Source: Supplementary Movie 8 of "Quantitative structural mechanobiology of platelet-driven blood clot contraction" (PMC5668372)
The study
The authors clot human platelet-rich plasma from healthy donors with calcium and thrombin, film platelets and fibrin by confocal microscopy for up to 50 min, and measure the clot's structure and mechanics during the process called clot contraction.

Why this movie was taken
It is one of several 3D reconstructions of a clot seen from different angles. This one is a side view of a region near the clot edge; other movies show the interior. Platelets are labelled with calcein (green) and fibrin with Alexa Fluor 594 fibrinogen (red); overlap looks yellow. No inhibitor is mentioned. The glass was probably coated with Triton X-100 so that fibrin would not stick; the paper says this for its clot-edge experiments, not for this file by name. Single panel: a white box with ruler ticks outlines the imaged volume (z-stacks about 35 µm thick). The clock at lower right runs from 0:00:00 to about 0:23:52 (h:min:s), about 65 s per frame if evenly spaced. The colour bar above it is labelled Time. Scale bar 10 µm.

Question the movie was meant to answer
How do the platelets and fibrin near the edge of the clot change in position and amount over time, if at all?

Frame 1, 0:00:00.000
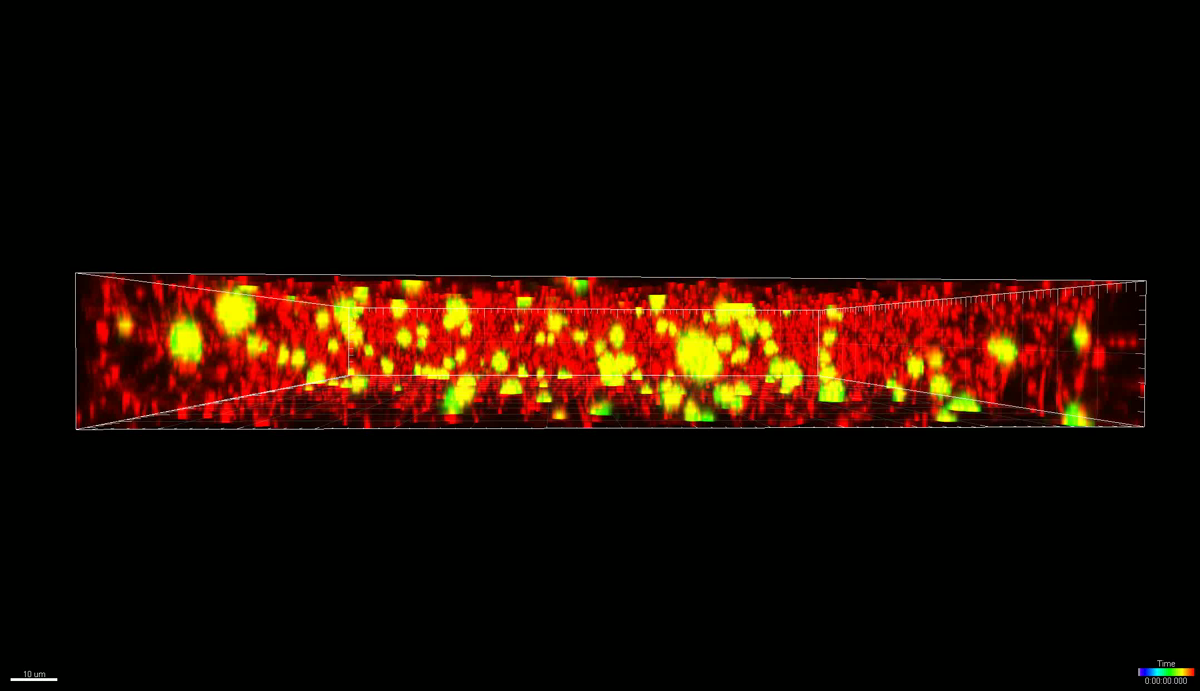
This is a young clot in which thrombin has done two jobs: it has cut fibrinogen so that it polymerises into fibrin, and it has activated the platelets. Activated platelets bind fibrin through the integrin αIIbβ3, which links the fibres to actin inside the cell. In other work, platelets extend filopodia, and non-muscle myosin IIA drives them to pull fibres in, drawing cells together and compacting and stiffening the network [PMC10449797]. With no inhibitor mentioned, this machinery should be intact. The experiment asks what that pulling does near a clot edge, where network on one side has little to balance the inward tension. If the glass is non-stick, the edge should also be free to retreat.

At clock zero the scaffold has already formed: fibrin spans the volume. It looks thinner at both ends, and partly near the floor, because the line of sight crosses less clot there. Calcein-loaded platelets are scattered through its full depth, many as single cells or small groups a few micrometres across. A few bodies reach about 8 µm, too large for one platelet, so they are probably aggregates. Calcein retention indicates intact membranes. Fibrin signal overlaps many platelets only in part, and several near the floor show mostly calcein, so the cells do not yet look heavily coated; looking through a thick network would also superimpose the two. One frame cannot show whether contraction has begun.

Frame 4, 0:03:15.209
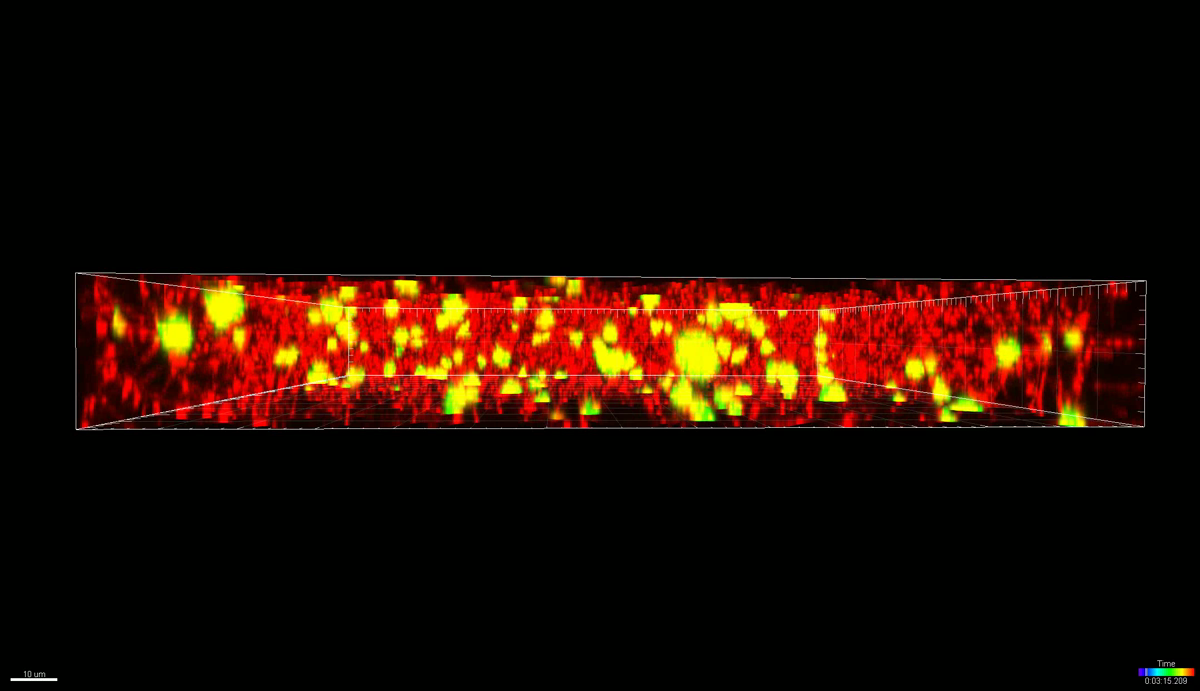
Platelets are now pulling the network, and the clot responds as a whole in shear: its upper half slides about 1.2 µm toward the end with the two large aggregates while platelets on the floor stay put. Fixed floor cells argue against drift of the sample, so the base is probably held to the glass. The two large aggregates and a small platelet beside them shift about 1.5 µm outward and up, most of it in the first minute. They move together and with the rest of the upper network, so these cells probably ride on shared, tensed fibrin rather than crawling separately.

Nearby, two small platelets close from roughly 5 to 3 µm apart and then overlap in this view, probably by shortening the fibrin between them; overlap does not show that they fused. At the opposite end, the outermost platelet moves inward by about 1.6 µm and a larger body by nearly 1 µm. Their gap seems to narrow, but they lie well apart in depth.

The large central aggregate barely moves. Fibrin signal on platelets rises while calcein stays steady, consistent with fibrin gathering on their surfaces, though continued polymerisation could add to it. Fibrin still spans the volume, and no retreating clot edge is evident.

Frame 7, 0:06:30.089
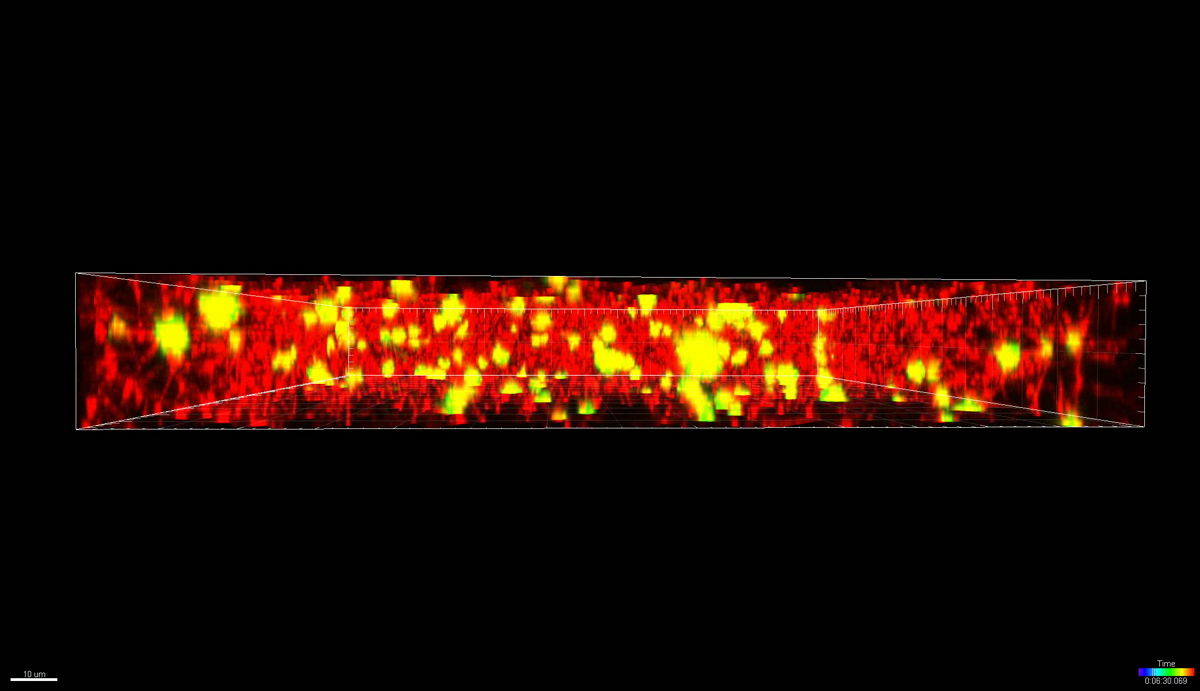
Platelets keep loading the network with tension, and the upper clot goes on creeping toward the end with the two large aggregates, by about 0.5 µm in three minutes, less than half the earlier shift. Platelets on the floor again stay where they are, so this remains shear over a held base. The two aggregates and their small neighbour move outward by only 0.1–0.5 µm and no longer rise; they sink slightly if anything. Their motion matches that of the upper network, which again suggests cells carried on linked fibrin. Below the outer aggregate, a thin fibrin strand becomes clearer toward the floor, probably a fibre pulled taut.

At the opposite end, fibrin becomes more distinct as converging strands beneath a small platelet, running toward another on the floor. Fibrin signal strengthens across the region and on the platelets, while calcein hardly changes. Gathering of fibres around cells, continued polymerisation or both would do this; net loss of label by bleaching would not. The floor platelet looks smaller, through reshaping, calcein loss or leaving the volume.

The slow, height-graded creep is contraction without retreat: no free edge enters the view.

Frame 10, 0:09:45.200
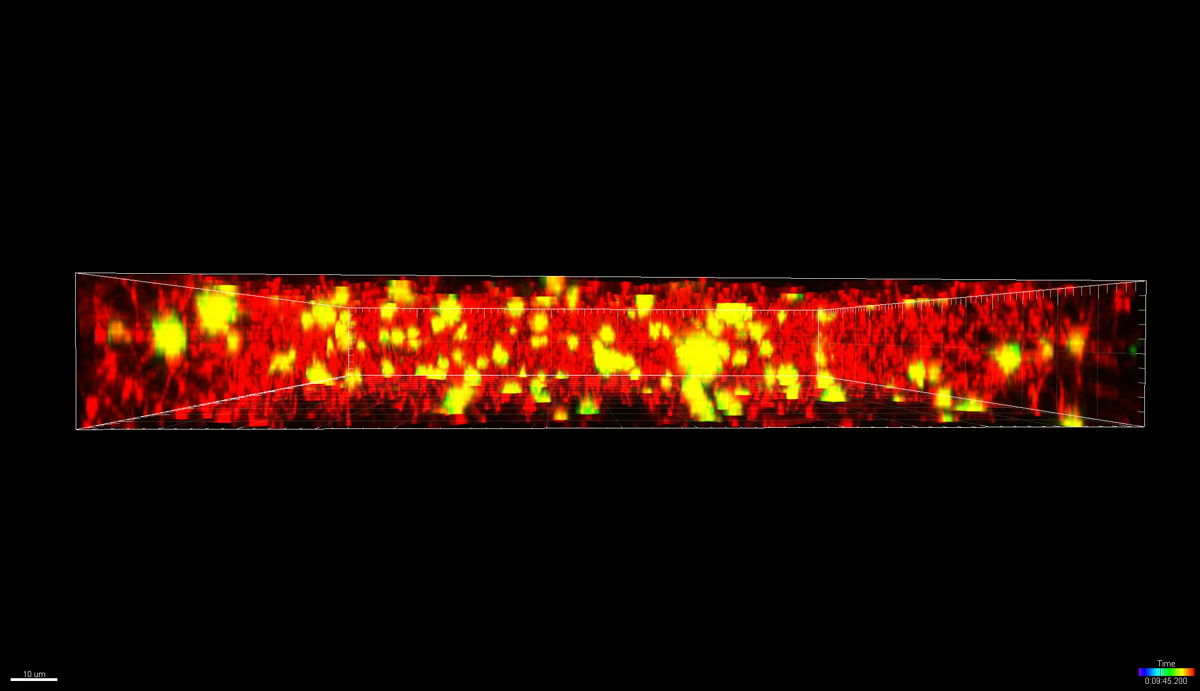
Platelet-driven movement is slowing throughout the clot, probably because the pulled fibrin is now taut enough to resist further shortening, although weaker myosin pulling would look the same. The upper network shifts only about 0.3 µm toward the end with the two large aggregates, against about 0.5 µm and 1.2 µm in the two earlier intervals, and the floor platelets stay fixed. The aggregates and the small platelet beside them creep outward by about 0.2–0.7 µm and sink slightly. The strand below the outer aggregate persists and remains joined to it, which supports a load-bearing tether to network nearer the floor rather than a passing fibre.

At the opposite end, the small platelet above the converging strands settles by about half a micrometre toward the floor platelet, as a shortening connection would predict. Yet the strands themselves become less distinct, so bundling or movement in depth remain possible. Fibrin signal on platelets and across the network still rises, but more slowly, so bleaching is an unlikely cause. A small calcein-positive body with little fibrin overlap appears at the outer margin only at the end; it may be a loosely attached platelet entering the volume.

The platelets keep their arrangement, and the clot still shows no bulk retreat.

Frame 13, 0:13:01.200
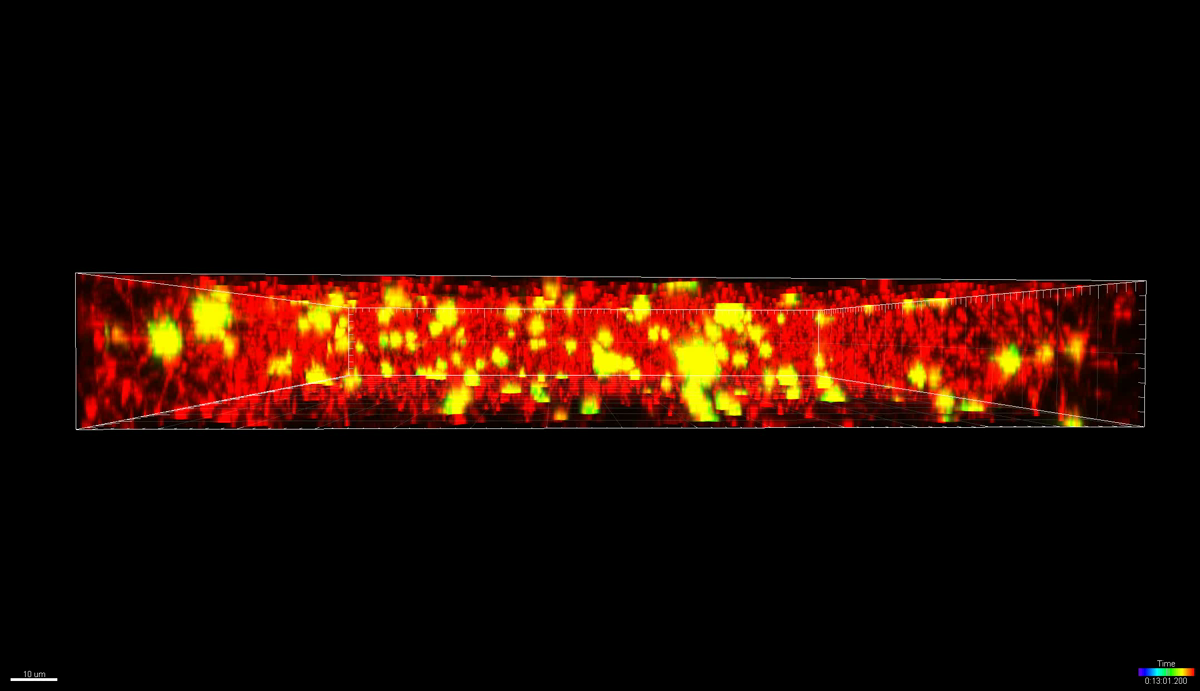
Platelets in the upper clot now settle toward the floor by about 0.5–1 µm, so the network is beginning to shorten vertically as well as sideways. The same cells move about 0.5 µm toward the end with the two large aggregates, faster than in the previous three minutes, while platelets on the floor barely change position. Movement that grows with height argues against focus or stage drift and fits platelet tension acting on a clot held at its base.

A calcein-positive patch emerges at the roof of the imaged volume above the middle, while patches toward the end with the converging strands, already faintly present, brighten. These are probably platelets carried in from above as the clot settles.

The two large aggregates share this motion, going outward by about 0.5 µm and down by about 0.4 µm, so the lull was not the end of contraction. At the opposite end, the strands toward the floor persist while the platelets above them sink slightly, strengthening the case for tethers that transmit tension.

The small outer calcein-positive body disappears within about a minute, so it was more likely passing, unattached material than a platelet joining the network. No free edge is in view.

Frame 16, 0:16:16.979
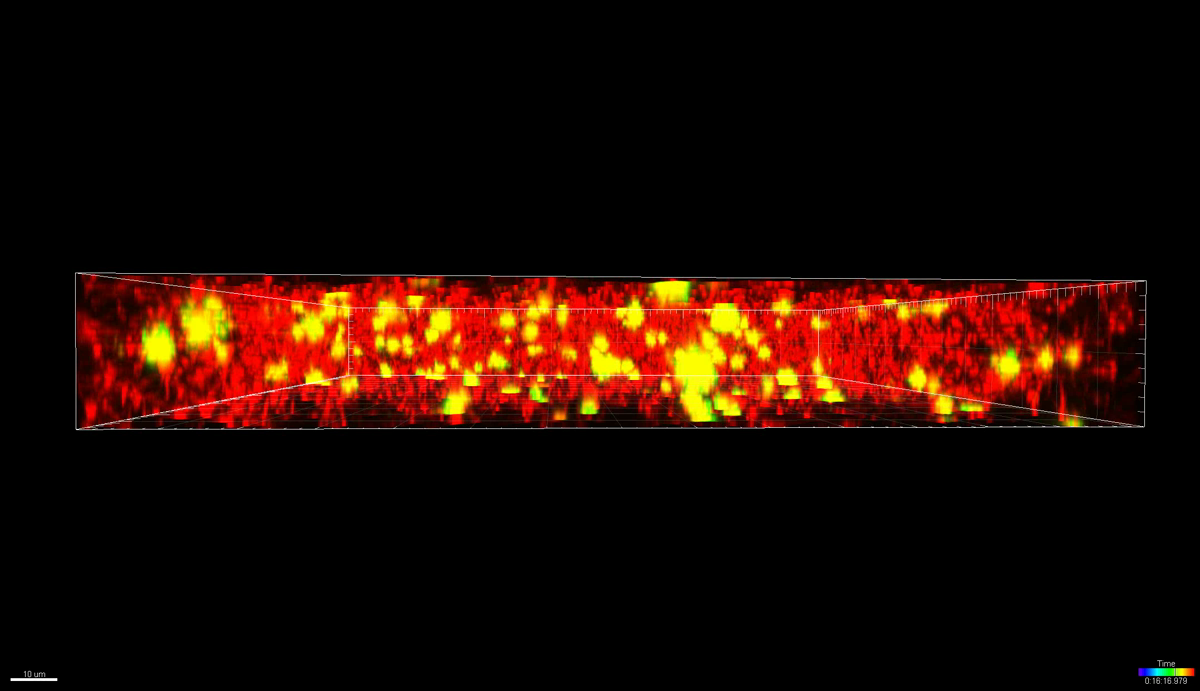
The upper clot is now being drawn down and sideways faster than before, so platelet tension is compacting it vertically as well as shearing it. Upper platelets sink by about 1.4 µm and shift by about 0.8–1 µm toward the end with the two large aggregates, whereas those on the floor sink hardly at all and shift about 0.2 µm. This height gradient fits vertical compaction with shear better than sample drift. A calcein-positive mass at the roof above the large central aggregate grows steadily, probably an aggregate carried in from above.

The two large aggregates and the small platelet beside them travel outward and down by about 1 µm. The outer aggregate's tether turns more upright and its attachment cone broadens, consistent with fibrin being gathered there. The inner aggregate's core narrows as its inward side breaks into dimmer patches, through reshaping, partial separation or calcein loss.

At the opposite end, platelets settle by about 0.5–0.8 µm and move inward by about as much. No free edge is visible.

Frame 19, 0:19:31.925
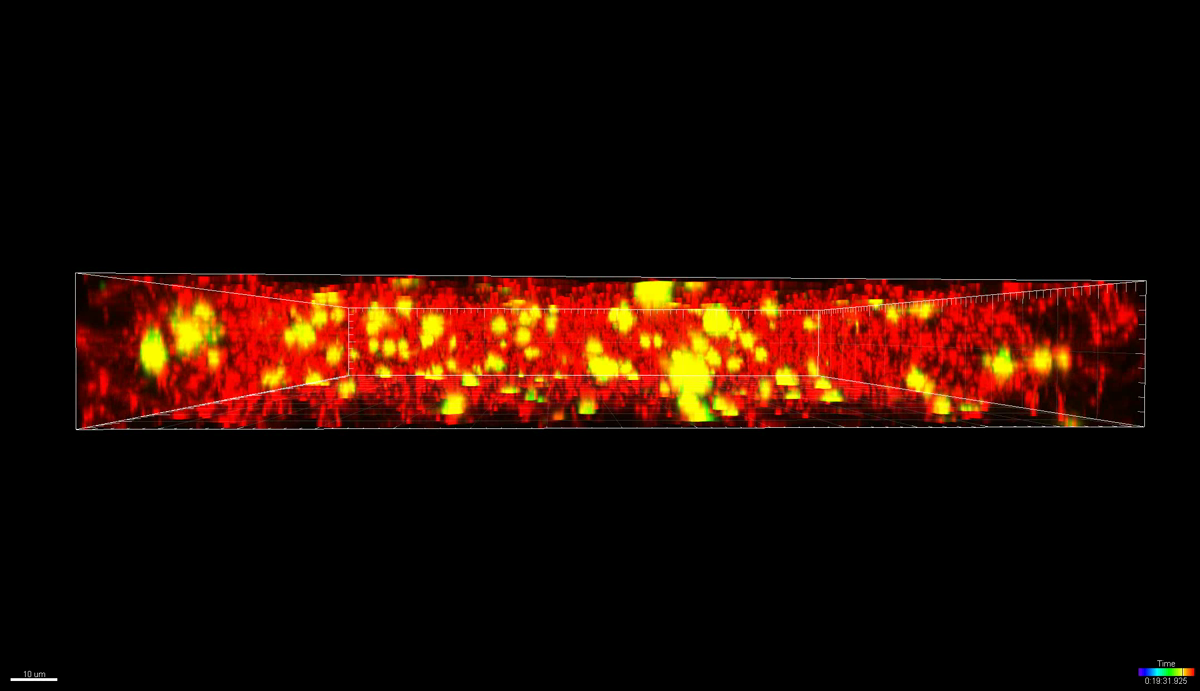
The upper clot keeps moving as one connected sheet toward the end with the two large aggregates, and its slide is growing: upper platelets travel about 1–1.5 µm in three minutes and sink by nearly 1 µm. The pair and their small neighbour go outward by about 1 µm, and the roof mass moves about 2.4 µm, more than anything below it. Platelets near the floor shift only about 0.2 µm, so this is shear over a nearly fixed base, not sample drift. The lower network is probably anchored, despite any non-stick coating.

At the opposite end, settling has largely given way to inward movement. The outermost platelet moves in by about 1.3 µm, and a smaller shift of its neighbour leaves less clear gap between them in this view. They lie about 20 µm apart in depth, so the closing gap is mostly cells at different depths lining up rather than one pulling the other. Strands keep their feet near the floor while these platelets move, supporting the tether reading. The dark zone beyond them widens, and this end may face the free edge, though fibrin persists outside it.

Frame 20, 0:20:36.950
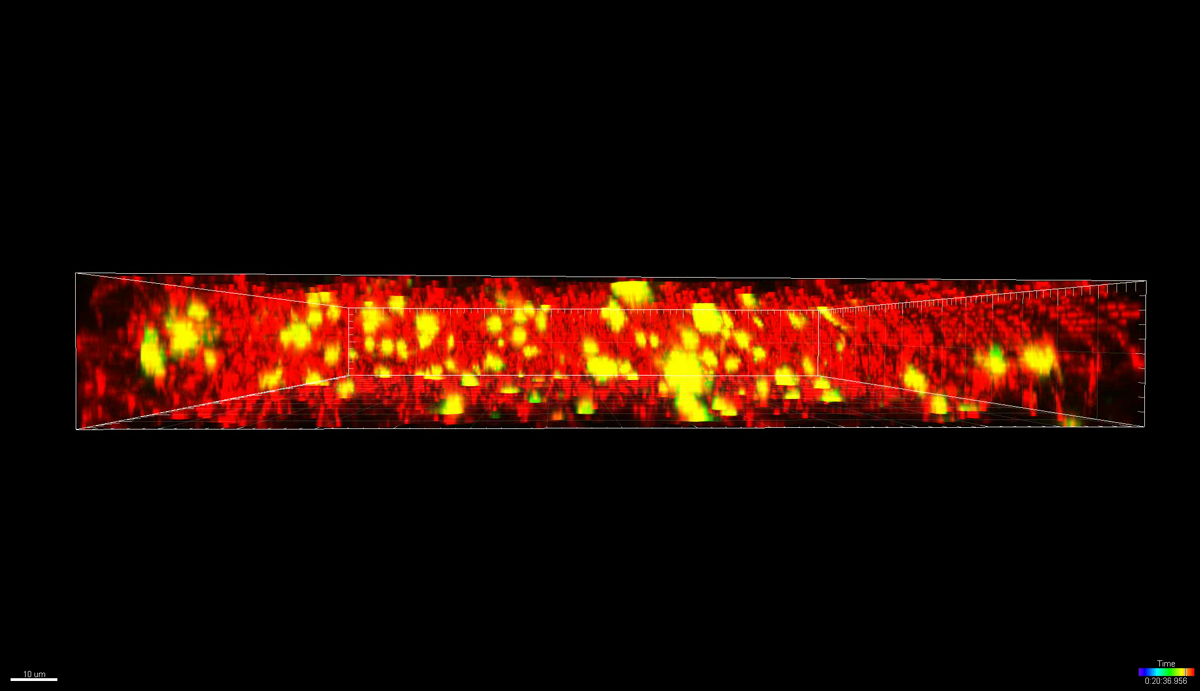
Contraction is accelerating, and it is fastest high in the clot. In about a minute the roof mass moves roughly 3 µm toward the end with the two large aggregates, more than in the previous three minutes. Upper platelets follow by about 0.5–0.8 µm, up to twice their earlier rate, and most floor platelets stay put, so the shear over an anchored base is steepening.

At the opposite end, the outermost platelet and its neighbour both move inward by about 1–1.5 µm. They now overlap and look like one body, but they still lie about 20 µm apart in depth, so this is superposition and neither contact nor fusion. Strands below them keep their feet while they move, and the outer one now leans inward. A thin calcein-positive extension runs down beside them, probably platelet cytoplasm stretched along a fibre.

Above them, fibrin fills the formerly dark upper zone, but as rows of repeated, sideways-shifted copies. This network was moving while the upper slices were being recorded, so faster motion had probably begun there before the scan ended, with the floor still in place. The outer side therefore still holds network, and no free edge is yet in view.

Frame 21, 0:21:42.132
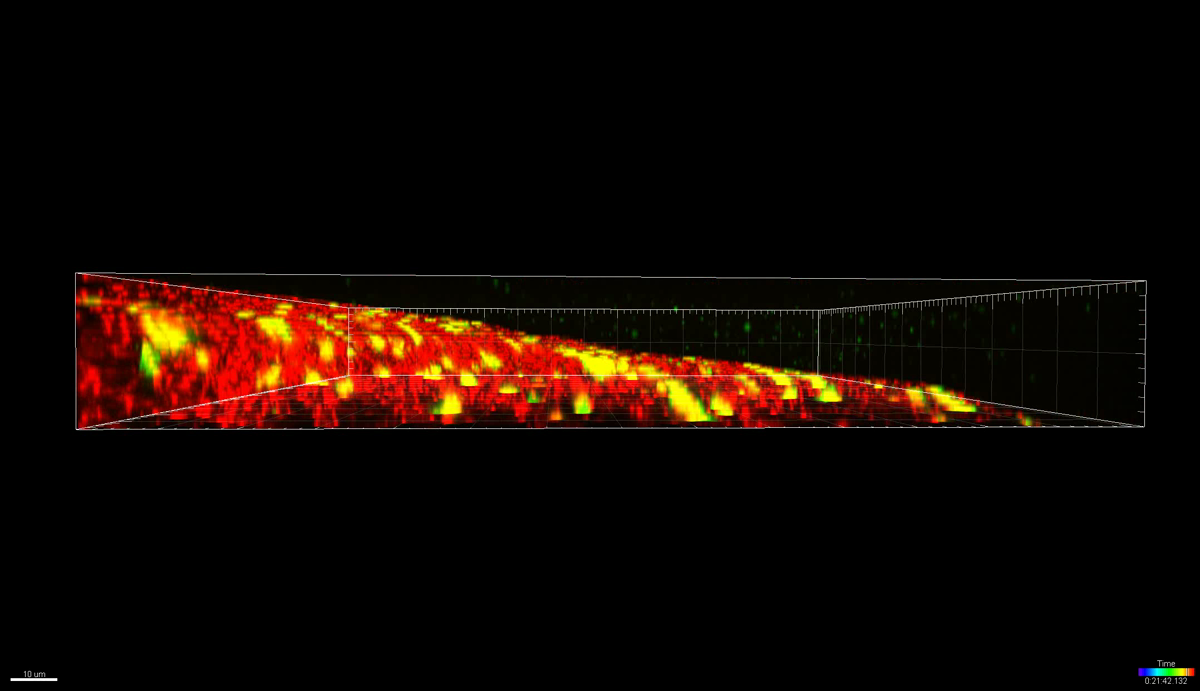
The clot has begun a sudden retreat toward the end with the two large aggregates, turning slow shear into rapid withdrawal. Within about a minute, fibrin and platelets clear from the upper volume, starting at the end with the converging strands, so that end faces the free edge. What remains is a wedge, tall toward the two aggregates and thinning to the floor at the opposite end.

The wedge need not be the clot's true shape. Single platelets and fibres appear as rows of sideways-shifted copies, one per optical slice, so the network was moving fast while the stack was scanned. If scanning ran from the floor upward, each higher slice caught the edge farther back, and the slope largely records its path. The edge would then have crossed about 140 µm at roughly 2 µm per second or more. The elongated streaks on the slope are thus mainly smeared platelets, not evidence of a stretched skin.

Floor platelets and the base of the large central aggregate are still in place in the lowest slices, while the aggregate's top is displaced toward the retreat. Such speed suggests release of stored platelet tension after some attachment failed, although no rupture is visible. Dim calcein-positive specks without visible fibrin remain in the cleared space, probably loose platelets or fragments in expelled serum.

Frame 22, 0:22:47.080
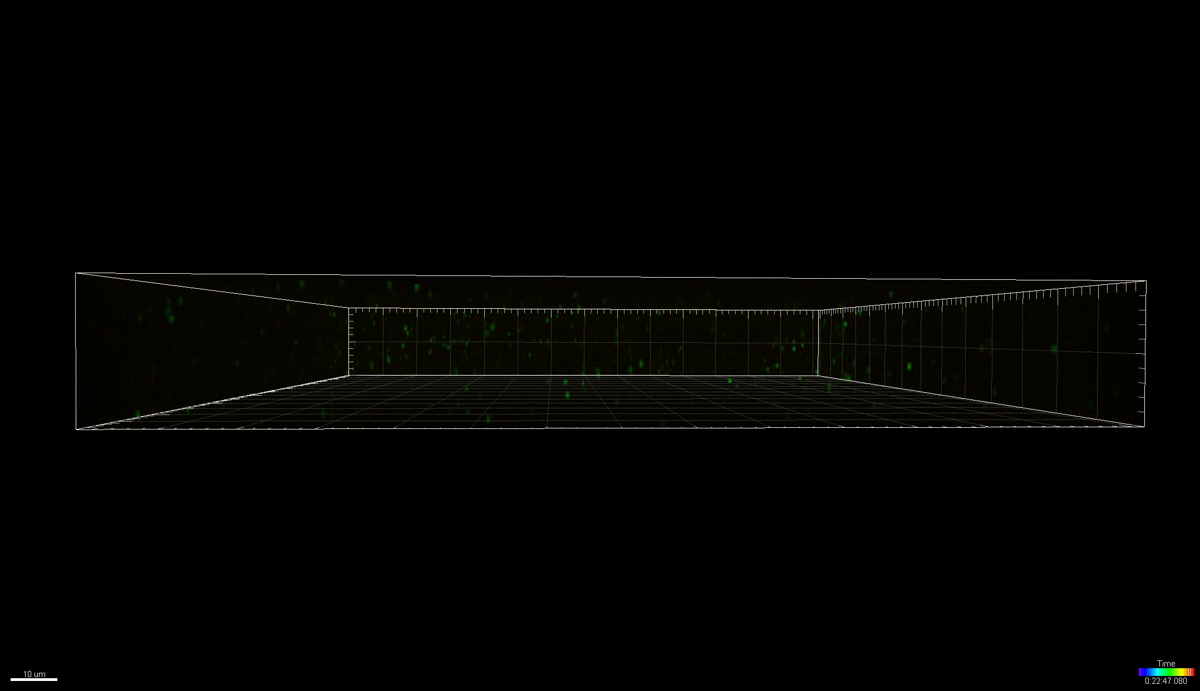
The whole clot has now left this region, because its base has finally let go of the floor. Within about a minute, all remaining fibrin and platelets, even the floor platelets that held their places throughout the slow shear, disappear. Almost no fibrin stays behind, so the anchorage I inferred was temporary, and its clean failure fits a non-stick glass.

Calcein-positive specks are still detected, and platelets and fibrin vanish together, so departure explains the loss better than bleaching or platelet death. The clot probably withdrew past the two large aggregates, continuing the earlier retreat, though lifting off is possible. Crossing the view within about a minute far exceeds the slow shear, which ran at about 1 µm per minute or less, and about 3 µm per minute at the roof at its fastest. That suggests recoil of tension stored by platelets once adhesion failed, rather than a burst of myosin activity.

The specks now occupy the space where clot stood, probably loose platelets or fragments in serum filling behind it.

